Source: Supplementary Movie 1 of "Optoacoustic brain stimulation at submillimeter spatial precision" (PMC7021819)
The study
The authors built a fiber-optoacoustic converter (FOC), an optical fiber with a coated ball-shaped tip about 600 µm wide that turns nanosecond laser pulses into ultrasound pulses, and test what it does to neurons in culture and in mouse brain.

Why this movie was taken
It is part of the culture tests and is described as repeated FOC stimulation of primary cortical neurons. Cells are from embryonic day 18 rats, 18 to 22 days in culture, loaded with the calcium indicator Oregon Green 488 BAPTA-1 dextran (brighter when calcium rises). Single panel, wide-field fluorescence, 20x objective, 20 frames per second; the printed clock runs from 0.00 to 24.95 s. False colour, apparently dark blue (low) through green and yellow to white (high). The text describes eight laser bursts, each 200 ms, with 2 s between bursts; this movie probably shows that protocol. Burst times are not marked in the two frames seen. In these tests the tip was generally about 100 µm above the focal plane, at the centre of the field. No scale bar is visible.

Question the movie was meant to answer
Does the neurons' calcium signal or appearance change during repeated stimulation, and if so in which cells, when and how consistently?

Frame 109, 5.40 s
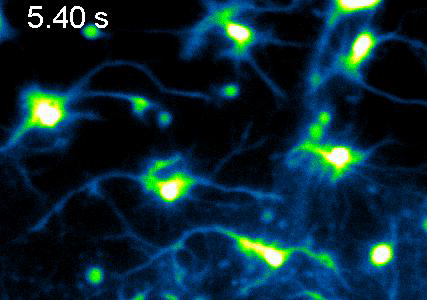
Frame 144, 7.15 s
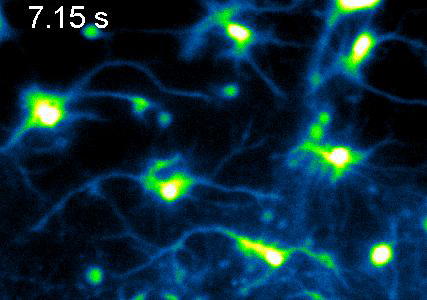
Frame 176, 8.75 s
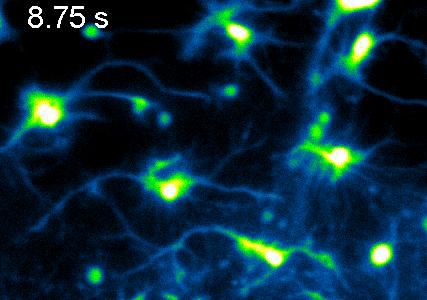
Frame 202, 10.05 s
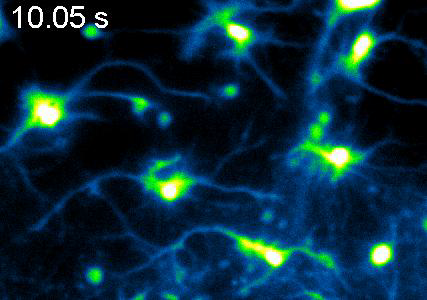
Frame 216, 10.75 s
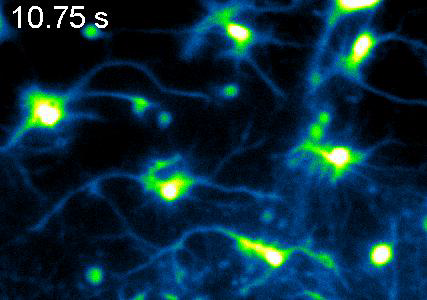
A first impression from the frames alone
Brief field-wide dimming at each burst, possibly a readout of the transducer tip rather than of cells. Seen: the background darkens for about 0.2 to 0.3 s at each of eight bursts and then returns; the kymograph shows faint dark bands just after each label, in cell-free areas too. Inference: a drop where there are no resolved cells suggests the source is out of plane. One idea not in the notes is that the tip about 100 µm above adds scattered or autofluorescent light, which falls when the coating warms or shifts. Dye warming, tip motion, or reduced calcium outside the focal plane are rivals. If it comes from the tip, it is a built-in timing and heating monitor. If it comes from neuropil or glia, it would be an unexpected decrease in calcium or a change in scattering.

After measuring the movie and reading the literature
Background haze dims while the laser fires
At all eight laser bursts in this one movie, the blurry background between the neurons darkens for about 0.22 s while the neurons brighten; the drop behaves like lost out-of-focus light rather than a calcium fall in the cells, but its cause is untested.

The deciding test, the same tip over a dish without cells or dye, cannot be run here, so the cause stays untested. Everything below comes from one movie.

The neurons brighten at each burst, as the authors intended to show. Between them, the haze does the opposite. It darkens at 8 of 8 bursts by 10 to 13 display units from 50, against noise of 0.64 and sham dips of at most 1.6. At every burst 39 of 40 windows fell below the worst sham window, and the deepest point stayed in the same small zone.

The dimming lasts 0.21 to 0.23 s, matching the 200 ms burst. It begins 0.04 to 0.26 s after the printed label, by an amount that varies from burst to burst; all six neurons measured shift with it (r at least 0.99), about one frame later. The labels, exactly 40 frames apart, therefore seem nominal. That the dip marks the true laser time is inferred: there is no trigger record.

A calcium fall is unlikely. The dip recovers in about 60 ms, is nearly field-wide, and the paper's glia gave a small rise. Movement and blur are unlikely too: patches shift by no more than 0.05 pixel and contrast does not fall, whereas a half-pixel blur lowers it.

The loss behaves as a veil removed. In the first dimming frame, brighter structures lost no more than dim ones in 36 of 40 windows. The same test detects an injected 3% proportional loss at any black level tried, and the slope makes no upward jump when the dip ends. This excludes quenching of the in-focus cells as the main effect, though 1 to 2% could hide under calcium. It supports the first reader's out-of-plane source without identifying it: tip light, warmed dye in the gap, a thermal lens and slight tip movement all remain.

Some results do not help. Four of 40 windows had a non-positive slope. The deepest zone lies 40 to 45 pixels above the frame centre, in the area least lit by cells, so calcium glow may shape the map. Gaussian fits were weak per pixel or unstable in position, so I do not claim to have located the tip.

The passages and figures examined report soma traces only; supplementary traces S5 to S8 could not be opened. Stimulus-locked negative deflections are known from ultrasound heating in mouse cortex (PMC10871046) and thermal lensing in infrared-stimulated neurons (PMC13481085). What remains new is the dip in an optoacoustic-tip recording, its subtractive form, and its possible use as a clock. Mainly, it warns that weak signals over haze could be biased downward during bursts.

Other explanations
- Proportional thermal quenching of dye in the in-focus cells (about 10% as main cause): for, known in ultrasound imaging (PMC10871046) and the timing fits; against, the injected-loss control and a reported tip-surface rise of only 1.6 C. Quenching of out-of-focus dye in the warmed gap or above the focal plane is NOT excluded and belongs to the best class.
- Thermal lens: for, gives negative deflections with laser heating (PMC13481085); against, no lateral shift or sharpness loss in focus. Not excluded for out-of-focus light.
- Calcium fall in out-of-focus neuropil or glia (about 7%): for, it too would be out of plane and additive; against, burst-length box shape, 60 ms recovery, presence in 39-40 of 40 windows, and a small positive glial response in the paper (1.2%).
- Focus or stage movement (about 5%): against, registration and blur control; tip movement is not excluded.
- LED or camera flicker, display rescaling, colour coding (<5%): against, uneven in space, different time course from somata, not proportional, onset not locked to the label.

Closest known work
- PMC10871046 (opened, passages), nearest: focused ultrasound in mouse cortex gives a fast local fluorescence drop from heating mixed with calcium responses. Same: stimulus-locked dip plus calcium rise. Differs: in vivo GCaMP6f, quenching of labelled tissue.
- PMC13481085 (opened, passages): infrared stimulation of primary rat cortical neurons; 'thermal lensing artifacts ... appeared as negative deflections', set to zero. Same: cultured neurons, brief heat source. Differs: direct laser heating, no optoacoustic tip.
- PMC8277806, PMC9669258, PMC8941197 (opened, passages): optoacoustic emitters; no background dimming in the passages returned.
- PMC7021819 (opened): source.
Left as new: the dip in an optoacoustic-tip culture recording, its subtractive form, and its use to time bursts against printed labels.

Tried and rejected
- Sham windows: no dip.
- Registration and blur control: movement or defocus does not reproduce it.
- Proportional loss: injected 3, 6 and 10% losses are recovered by the slope test; the data do not show one.
- Single Gaussian for the tip: poor per pixel (0.19) and unstable centre by frame; not used to locate the tip.
- Label-based averaging blurred onset and recovery; replaced by alignment to dimming onset.
- Blob at (92,274) discarded because the label overlaps it. Blob at (164,117) showed r 0.67 and an early fall, fitting haze loss before a weak rise; other small round blobs brighten like somata, not pursued.
- True dF/F not computed: the dark end is clipped.

